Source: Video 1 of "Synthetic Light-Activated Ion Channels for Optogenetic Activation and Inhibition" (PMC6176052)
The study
The authors build light-gated ion channels by fusing a bacterial blue-light-activated adenylyl cyclase (bPAC), which makes cAMP, to cAMP-gated channels. They test the fusions in Xenopus oocytes, rat hippocampal neurons and Drosophila larvae.

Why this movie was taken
It follows one Drosophila larva expressing OLF-bP, a fusion of bPAC with a Ca2+-permeant cation channel, in its motoneurons (ok6-Gal4 driver). According to the supplement the larva receives 3 s of blue light (473 nm, 0.3 mW/mm2). The view is a single greyscale panel from a Leica DMi8 microscope; no fluorescent signal is used as a readout. The cyan disc at upper left is an added label marking blue light on, and is not part of the specimen. The red clock, apparently min:s, reads 00:05 in the first usable frame and 02:30 in the last. Playback is 6 times real speed. Scale bar 1 mm. The file number fits this caption, but a companion movie of another genotype may look similar.

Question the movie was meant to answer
Do the body shape and movement of an OLF-bP larva change with a short blue light pulse, and if so how and for how long?

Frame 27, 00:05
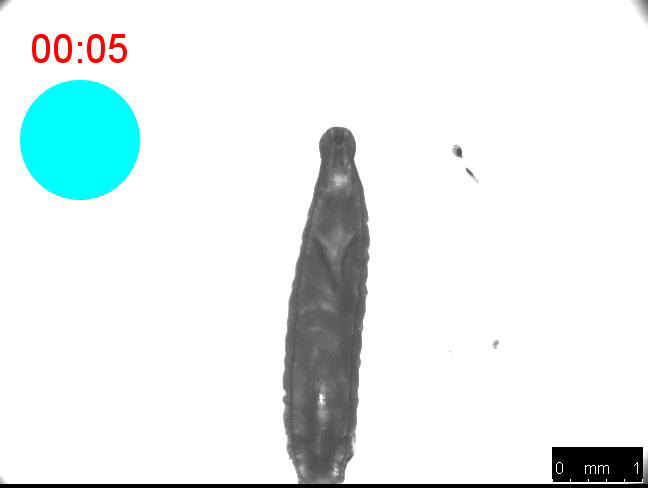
A Drosophila larva crawls by passing waves of muscle contraction from segment to segment. Circuits in the ventral nerve cord fire the motoneurons in sequence, and their axons release glutamate onto body-wall muscles, which squeeze a soft, fluid-filled body that works as a hydrostatic skeleton. In this animal the motoneurons carry OLF-bP. Blue light should make bPAC produce cAMP, which opens the attached channel and lets in Na+ and Ca2+. If that depolarises many motoneurons together, muscles in all segments should contract at once, shortening the body and blocking the wave. Because the signal is a diffusible messenger, the effect could outlast the pulse until bPAC switches off and phosphodiesterases clear the cAMP.

For the first five seconds, in the dark, the larva crawls in normally: its head advances in bursts of up to 0.5-0.75 mm at a mean of about 0.6 mm/s, and it bends briefly to one side near 00:04. Wild-type third instars crawl at about 0.64 mm/s, one 0.7 mm stride per second (PMC9199175). The light has come on less than half a second ago, so the body still shows its dark state: about 4 mm in view, slender, anterior segments tapering to a rounded head, the dark lines along the flanks, probably tracheal trunks, nearly straight. The tail lies at the edge of the field, so 4 mm is a minimum. The outline is the only readout; cAMP, Ca2+ and firing are not seen.

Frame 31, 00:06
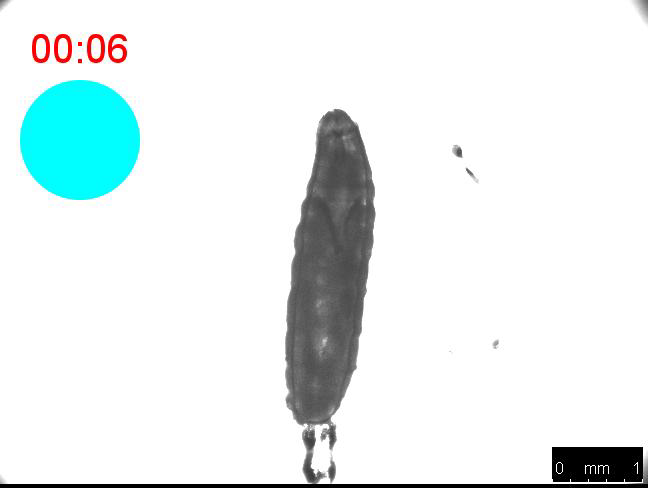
The larva is still moving forward as it shortens, which looks more like a peristaltic stride than a simultaneous contraction of every segment. In known forward crawling, the tail and gut are carried ahead first, then motoneurons drive a contraction wave toward the head. Here the tail advances by at least 0.6 mm and the posterior flanks bunch into folds while the front stays narrow. Those folds then partly smooth out as the anterior segments broaden and the neck behind the head disappears, so contraction seems to pass forward. The head gains about 0.2 mm, and the internal organs shift forward as well.

The body is now about 3.5 mm long, against at least 4 mm before; the dark and bright remnant behind the tail stays in place and is probably a fluid trail, so I exclude it. OLF-bP could already be adding tone to the muscles as cAMP builds up, but a normal stride also shortens the animal. Failure to re-extend would favour the channel.

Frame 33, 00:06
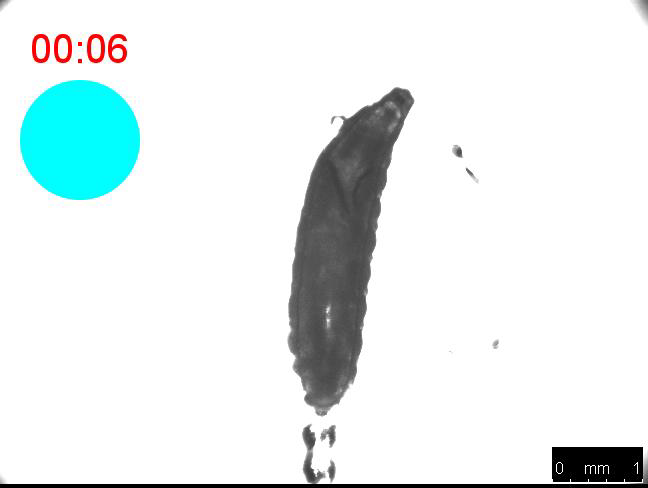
The larva can still re-lengthen and steer, so its motoneurons are not yet holding every segment contracted. Its front end extends forward and swings to one side, and the body measured along its curve grows from about 3.5 to 3.8 mm. That weakens the idea that the earlier shortening was caused by the channel and fits the end of a normal stride.

The bend probably comes from stronger contraction of anterior and mid-body muscles on one side: the inner flank is creased into small folds while the outer flank is stretched smooth. Pressurised body fluid would push the relaxing head segments out to a narrow tip. Meanwhile the tail moves up by only about 0.1 mm and its flanks bunch again, perhaps starting another wave.

In other work, larvae swing their heads while exploring and turn away from blue light using their own photoreceptors, so this turn may not involve OLF-bP. If cAMP is rising, its effect on the muscles is not yet evident.

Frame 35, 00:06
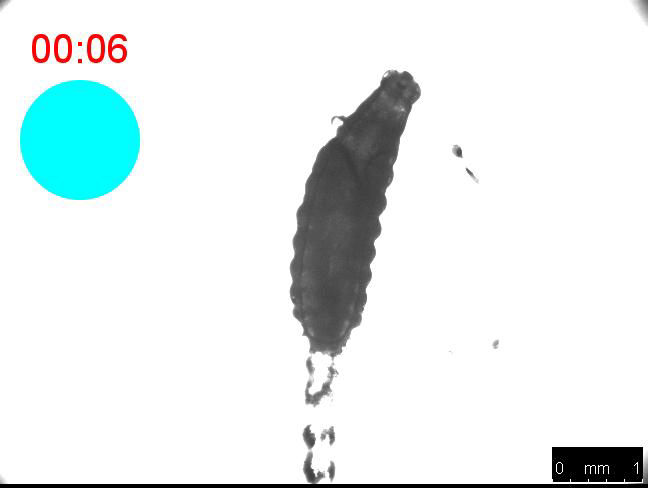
The larva pulls its tail forward again, but it is now folded along most of its trunk at once, the first hint that shortening may go beyond a travelling wave. Within the same clock second, the tail advances about 0.7 mm, leaving a fresh fluid trail, while the head gains only about 0.2 mm. The body drops from about 3.8 to 3.2-3.3 mm, below the earlier 3.5 mm, and the trunk widens slightly, as expected when longitudinal muscles squeeze a body of constant volume.

The creases are now regular and on both flanks, so the one-sided bend has given way to more symmetrical contraction. Mid-body and posterior muscles are probably active together, as OLF-bP depolarisation of many motoneurons would predict. Yet the anterior segments remain narrow and the blunt, lobed head still moves forward, so contraction is not body-wide, and a strong second stride remains possible. Whether these folds smooth out or persist will help separate the two.

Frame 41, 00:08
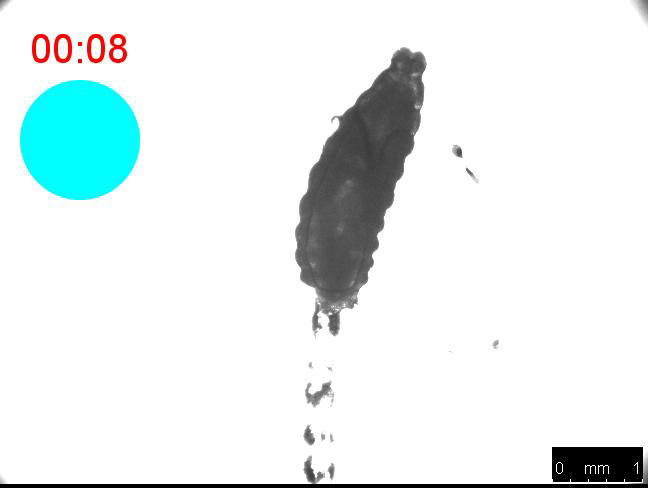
The larva is still pushing itself forward, but it no longer recovers its length between pushes, so a sustained contraction is probably building on top of a weakening crawl. The internal organs move first, shifting about half a millimetre toward a nearly stationary head while creases bunch at the tail. In other work this visceral "piston" begins each forward stride, so patterned motor output survives. The tail then catches up and the head reaches forward about 0.25 mm, but re-lengthening is only about 0.1 mm, and the head pulls back slightly.

The body ends near 3.0 mm, down from 3.2-3.3 mm. The folds noted earlier persist on both flanks and the anterior segments have broadened, so shortening now involves more of the body. That makes a strong second stride alone less likely and favours OLF-bP depolarising many motoneurons as cAMP accumulates. The extending head shows that contraction is incomplete; the outline cannot show whether cAMP or a light-avoidance reflex drives it.

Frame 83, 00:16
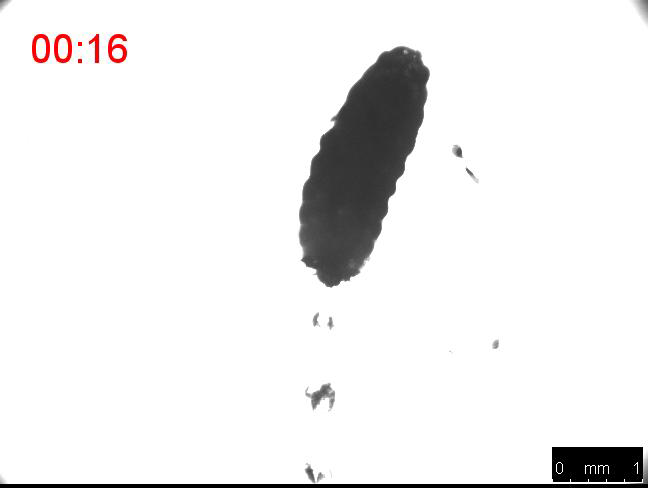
The larva has stopped crawling and is held contracted, as expected if motoneurons drive opposing segments together and leave no relaxed segment for a wave to enter. The shortening is completed while the light is still on: the tail is drawn in by another 0.25 mm or so and the body reaches about 2.8 mm, roughly three seconds after light onset. The light goes off between 00:08 and 00:09, yet the body keeps within about 0.1 mm of that length and in place until 00:16, with folds along both flanks.

The front keeps changing after the light ends: the narrow head tip pokes out briefly at 00:09, then draws in while the anterior segments broaden into a blunt barrel, so contraction now includes the region behind the head that had resisted it. The tail tip slowly changes from splayed to tapered, so small movements remain.

Persistence without light favours OLF-bP over an ordinary stride. Lingering cAMP probably keeps the channels open, with Ca2+ entry perhaps also promoting transmitter release, but a prolonged defensive reflex needs a control genotype to exclude. The darker body reflects loss of the blue light, so the vanished tracheal lines are not a tissue change.

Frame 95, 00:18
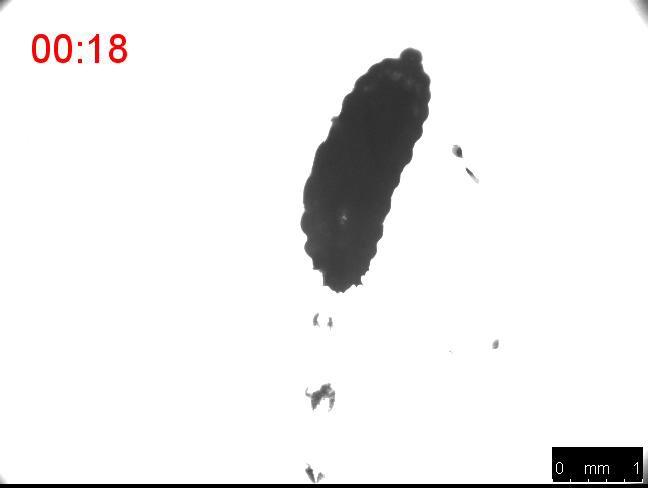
The larva's trunk stays held in contraction, but its head can still move, so the motor system is not completely locked. Between 00:16 and 00:17 the head tip pushes out as a narrow cone by about 0.2 mm, then draws back within about a second. A small rounded knob remains in front of newly broadened anterior segments, while the body stays near 2.8 mm and does not advance.

As the head retracts, the tail slides back by less than 0.1 mm and narrows, and the posterior flank lobes deepen. Anterior contraction probably pushes body fluid rearward, though a weak, aborted backward wave is also possible.

Brief head movements over a persistent trunk contraction suggest that patterned motor commands survive on top of tonic motoneuron drive, probably still sustained by lingering cAMP. They could instead be early signs of recovery, but the trunk has not yet lengthened.

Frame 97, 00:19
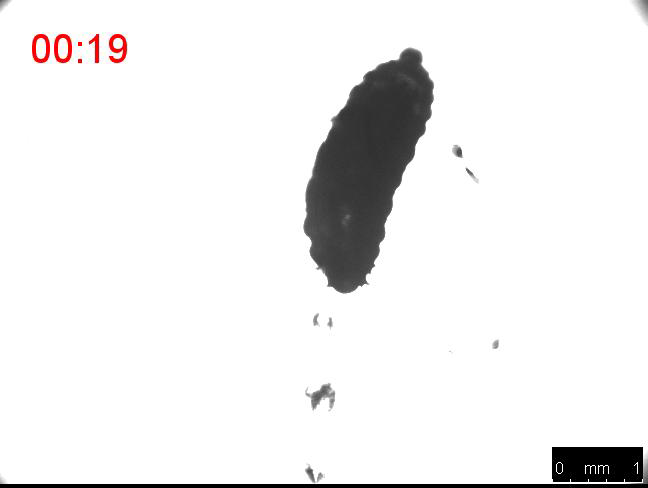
The larva remains locked in its shortened posture about ten seconds after the light went off, with only small, local adjustments of muscle tension. The body stays near 2.8 mm and the head knob holds its place, so there is neither a stride nor a recovery of length. The hindmost segments shift sideways by less than 0.1 mm and carry the internal bright spot with them. Their flank lobes become shallower and the tail end rounds out, while creases sharpen along one shoulder behind the head.

Tension is probably being redistributed between segments, with body fluid filling out the slightly relaxed tail. A feeble forward-going wave could look similar, but the tail does not advance, so any wave present is not moving the animal. The shallower lobes also weaken the earlier idea of an aborted backward wave, since the tail does not keep sliding back. Overall shortening that outlasts these shifts still fits tonic motoneuron drive from lingering cAMP, although cAMP itself is not seen.

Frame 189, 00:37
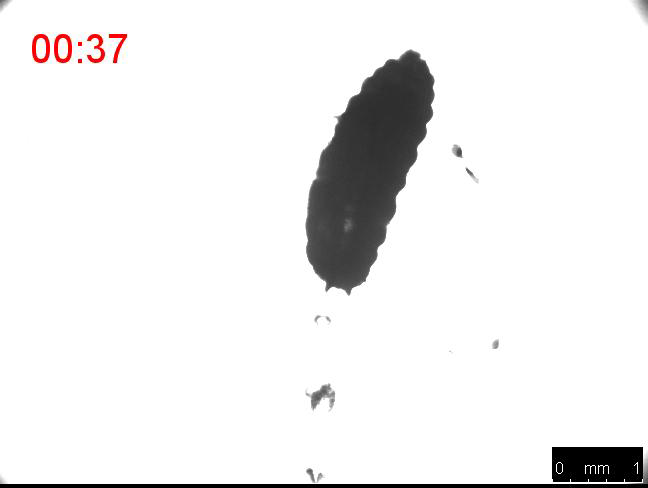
The larva's contraction lets go and then returns in the dark, so the light has left its motor system in slow, whole-body swings of tension rather than one continuous lock. From 00:19 to 00:25 the body lengthens from about 2.8 to 3.5 mm, the tail sliding back about 0.4 mm and the head out about 0.2 mm. Flank folds smooth along much of the trunk first and at the front later, as when relaxing segments let a fluid-filled body spring back. The larva does not crawl away.

The head then draws back slowly while the tail stays put. Folds return first in the anterior segments at about 00:31-00:32, then along the mid trunk by 00:34 and the hind trunk by about 00:36, and the tail is drawn forward from 00:32. By 00:37 the body is again about 2.8 mm and almost where it started.

A forward stride runs from tail to head (PMC9199175), so this front-to-back refolding does not look like a failed forward step. A slow backward-type wave is possible, but the front does not relax behind it, which fits motoneurons being recruited one segment after another into a sustained contraction. Residual excitation is likely; transmitter depletion, depolarisation block or central bursts could explain why it comes and goes.

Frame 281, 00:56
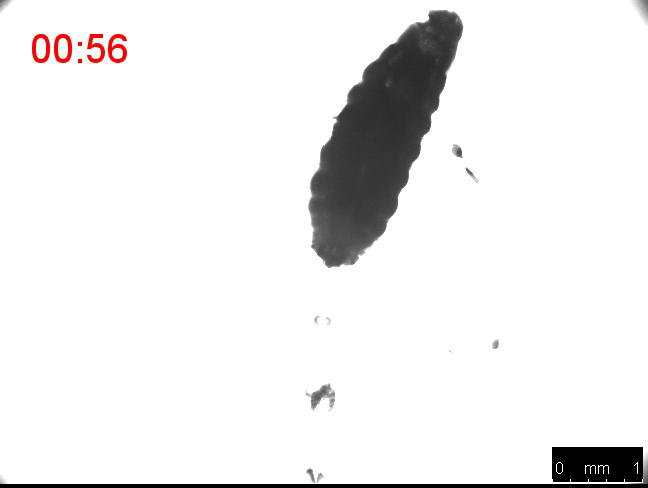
The larva regains a weak forward step and then keeps probing with its head while the trunk stays contracted, so motor control is uneven along the body. Between 00:37 and 00:40 the tail and head each advance about 0.2 mm at an unchanged 2.8 mm length, and the internal bright spot shifts forward slightly more. The trunk then stops.

The head does not. From 00:38 to 00:51 it reaches out and withdraws about nine times, by roughly 0.1-0.2 mm, sometimes bending to one side, and late in this run it cycles about once a second. The body measures about 2.9 mm with the head in and 3.1 mm with it out. These cycles continue to 00:56, the front becoming broader and paler, and from about 00:51 bright patches of fluid with dark rims appear at the tip whenever the head withdraws. The tail barely moves, loses its jagged outline and turns paler.

Persistent flank lobes suggest trunk motoneurons are still overactive some 45 s after the light, yet the head muscles follow a rhythm. Head segments may carry less channel, receive stronger patterned commands, or recover sooner as cAMP falls; none of these is tested here.

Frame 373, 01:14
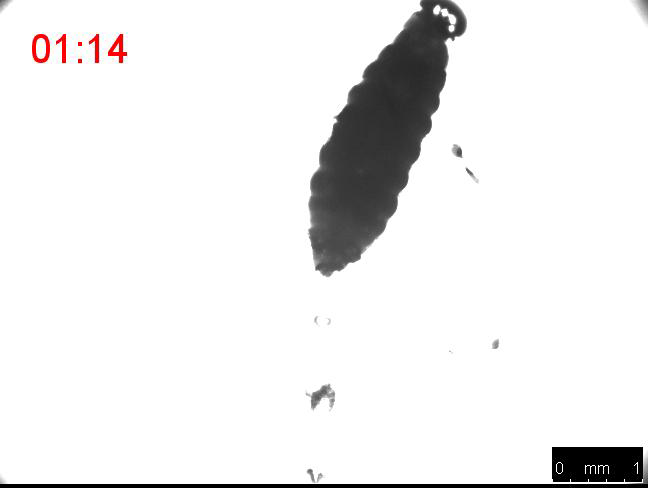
The larva's trunk is still held contracted about 65 s after the light went off, while its head keeps extending and withdrawing into a growing pool of fluid. A cap with a dark rim and bright, lens-like spots sits on the head by 00:59 and widens to about 0.5 mm by 01:14, reaching the edge of the field. The head repeatedly pushes out through or beside it, as at 01:03-01:07 when a smooth, broad lobe emerges along one side, and then pulls back and leaves the spots behind. Tissue and cap therefore move separately, which favours a droplet or film meniscus over a swollen head, so the cap cannot be counted as body length.

The source of the fluid is not shown. It could be regurgitated, but this larva also leaves wet trails, and in a companion movie similar fluid collects at the head of a smooth, uncontracted SthK-bP larva, so high body pressure is not needed.

The mid-body stays in place with its flank lobes intact, so there is no stride. The tail splays briefly into pale corners, then from 01:05 narrows to a cone and slips back about 0.1 mm. A rhythmic head on a stiff trunk fits patterned commands persisting over tonic motoneuron drive from lingering cAMP.

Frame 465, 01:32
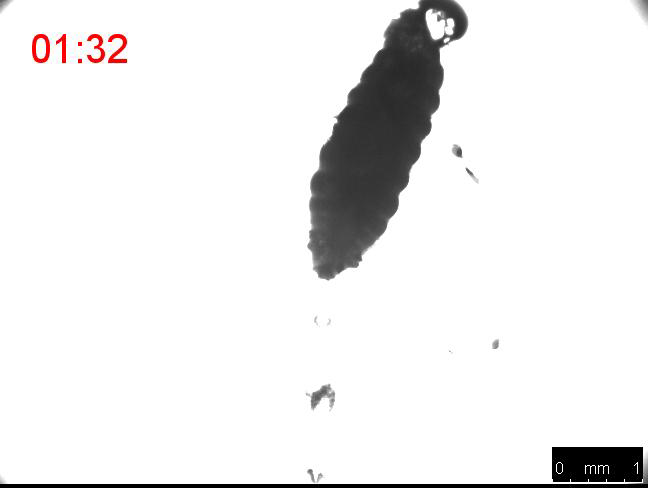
The larva still cannot stride, about 80 s after the light went off, but its head swings from side to side on a trunk that stays contracted. The mid-body folds hold their places and the flank lobes persist, so the trunk probably remains under tonic motoneuron drive, or is otherwise slow to relax.

The front is by far the most active region. At 01:17-01:19 the anterior segments bulge past one side of the cap, then pull back. From about 01:23 the shoulders narrow, and at 01:27-01:29 a smooth lobe swells out on the opposite side, becoming creased and remaining beside the cap to 01:32. Uneven muscle tension is probably turning the head first one way, then the other. Because the cap lies beside this tissue while its bright areas merge and enlarge, it is fluid or a bubble rather than a swollen head, though its source is unproven.

The tail splays, then rounds out and slips back by less than 0.1 mm without a following wave. Local motor activity thus survives, but coordinated crawling has not returned. Lingering cAMP remains plausible; fatigue or the fluid hampering the head could also contribute.

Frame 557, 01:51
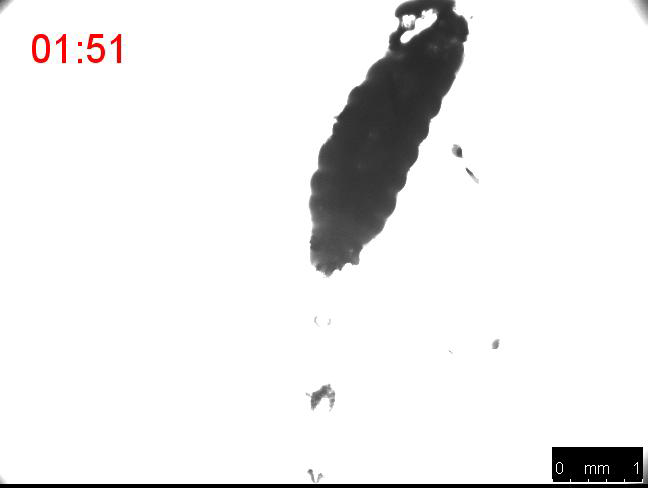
The larva keeps thrusting and swinging its head in the fluid, but its trunk stays contracted about 100 s after the light went off. The lobe beside the cap at 01:32 is gone by 01:36. Between about 01:36 and 01:40 the head pushes into the cap and withdraws, scattering and then merging its bright areas, while the cap spreads to about 0.8 mm. Creased tissue bulges on the first side again at about 01:42-01:44. The anterior segments then shift over, and by 01:51 dark, creased tissue lies on the cap's opposite side. The adjoining flank has become smoother, so muscles there have probably relaxed or been stretched by body fluid as tension shifts between the two sides.

These alternations suggest that asymmetric motor commands to the head still work; passive rocking against the sticky fluid would not easily explain the repeated thrusts and withdrawals.

Mid-body lobes hold their places, and the tail becomes notched while advancing only about 0.05 mm, so no stride follows. Lingering cAMP could still sustain trunk tone, but the head is partly out of view, so full body length and recovery cannot be judged.

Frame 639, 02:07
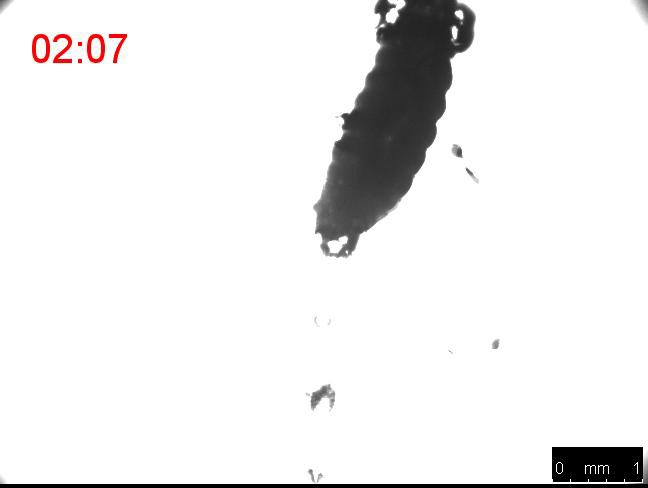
The larva is moving forward again about two minutes after the light went off, though slowly and with its trunk still shortened and lobed. Between 01:51 and 01:54 the head swings back to the opposite side of the cap and bulges there until about 01:58. With its outline almost fully in view, the body then measures only about 3.0-3.1 mm along its curve, so it has not regained its length. By 02:00 the front has straightened and pushed out of view, while the tail has followed by 0.2 mm. The tail tissue then draws forward another 0.2 mm or so, leaving a bright-spotted rim in place, probably a fluid film like the earlier trails.

Tissue slides past the cap, which stays almost where it was, strong evidence against a swollen head and for a droplet or bubble. "Anchored" no longer describes the trunk.

The sequence suggests that central circuits can again coordinate head and tail, probably because falling cAMP is easing tonic motoneuron drive. Yet this advance takes over ten seconds, against under a second for each early tail step. Escape from sticky fluid could also have helped.

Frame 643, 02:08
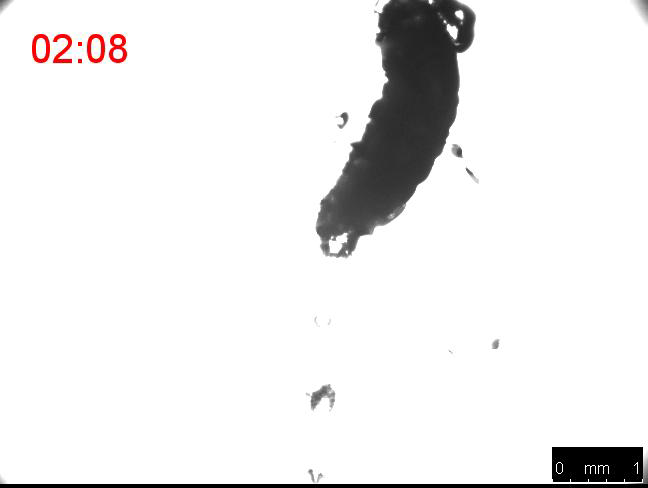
The larva bends its trunk to one side within about a second, so at least one motor action is again close to the speed of its early turn. The mid-body swings sideways by roughly 0.2 mm, peeling away from a small remnant, probably fluid, that stays behind, while the tail end holds its place. Fine creases sharpen along the inner flank and the lobes on the outer flank flatten, as in the turn at 00:06. Inner-side muscles have probably contracted while their outer counterparts relaxed or were stretched.

That left-right contrast suggests motor circuits can override the tonic drive, and the fading outer lobes mean trunk tone is no longer uniform, as expected if cAMP is falling. The mid-body also narrows slightly, which could mean it is lengthening, though a roll of the body would look similar. The head, out of view, might be pulling against the sticky cap and bending the trunk passively. No forward stride accompanies the bend.

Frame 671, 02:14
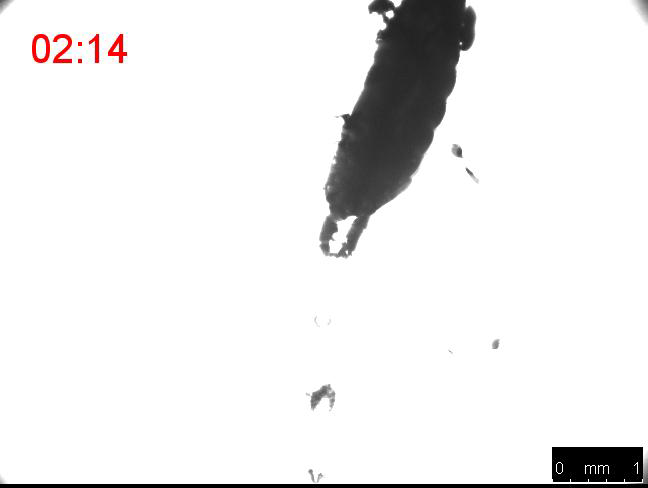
The larva completes its sideways bend as an active head sweep, then straightens and slowly gathers its tail forward. At 02:08-02:09 the head end swings into view on the concave side, clear of the cap, so the bend was not the work of a head stuck in the fluid. The head then leaves the view again. Mid-body tissue swings back between 02:09 and 02:11 and by about 02:12 meets the remnant it had peeled away from. Lobes reappear along the flank that had been stretched, while the opposite flank smooths toward the front. Muscles on the lobed side have probably contracted as their counterparts relaxed, although elastic recoil could help.

The tail tissue withdraws about 0.2 mm from the bright-spotted rim, which stays in place and lengthens behind it, supporting a fluid film rather than body wall. This could be a slow forward wave or simple trunk shortening; with the head out of view, a full stride cannot be confirmed.

The trunk also broadens again, from about 0.85 to 0.90 mm, so its narrowing in the bend was temporary, not lasting re-lengthening. Residual cAMP may still be raising motoneuron drive, but fatigue or sticky fluid could also slow the animal.

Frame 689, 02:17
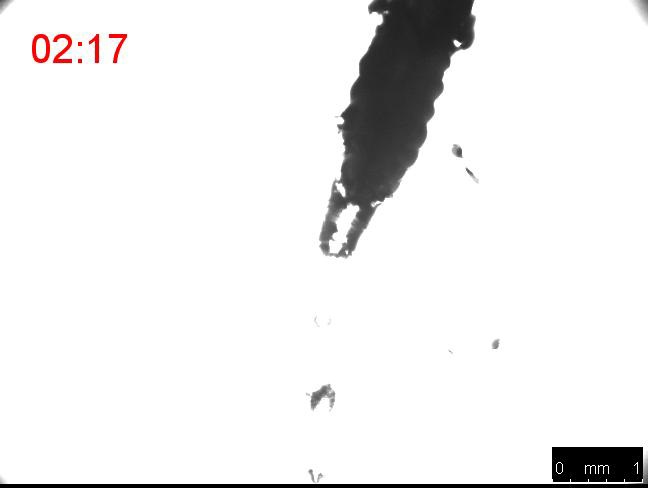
The larva keeps gathering its tail forward, and its contraction has become more even from side to side, as if longitudinal muscles on both flanks are now pulling together. Lobes appear from about 02:16 along the mid-body flank that had been smooth, while those on the opposite flank deepen. Over the same three seconds the tail draws forward by another 0.15 mm or so, slowly compared with the early strides, and the hind trunk slims as it pulls away from a film left along its sides and rear.

Some of the tail's earlier breadth was therefore probably adhering fluid, so the broadening in the last note is weaker evidence for shortening. The mid-body also shifts sideways by about 0.1 mm, opening a small gap beside the cap.

This could be a slow forward wave, or renewed tonic contraction from residual cAMP pulling the tail toward a front held outside the view. Whether the lobes smooth out in sequence would help separate them.

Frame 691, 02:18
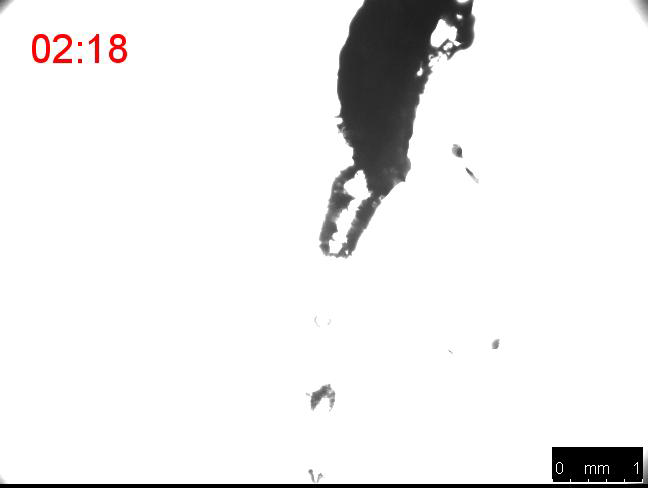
The larva bends its trunk again within about a second, this time the opposite way to the bend at 02:08, so motor circuits can still recruit either side. The mid-body swings about 0.2 mm away from the cap. The cap-side flank becomes concave and its rounded lobes give way to fine creases, while the far flank bulges smoothly and loses the lobes that appeared at 02:16. Muscles on the cap side have probably contracted while those opposite relaxed or were stretched.

That rapid loss of lobes argues that the even contraction in the last note was a passing phase, not a fixed tonic lock. The lobes fade without a visible sequence, so a forward wave is not shown.

The hind trunk also narrows by about a fifth and the tail draws roughly 0.1 mm further from its fluid film. This could mean lengthening, body rolling or shed fluid. Falling cAMP could be freeing these movements, although a head stuck or pulling outside the view might bend the trunk passively.

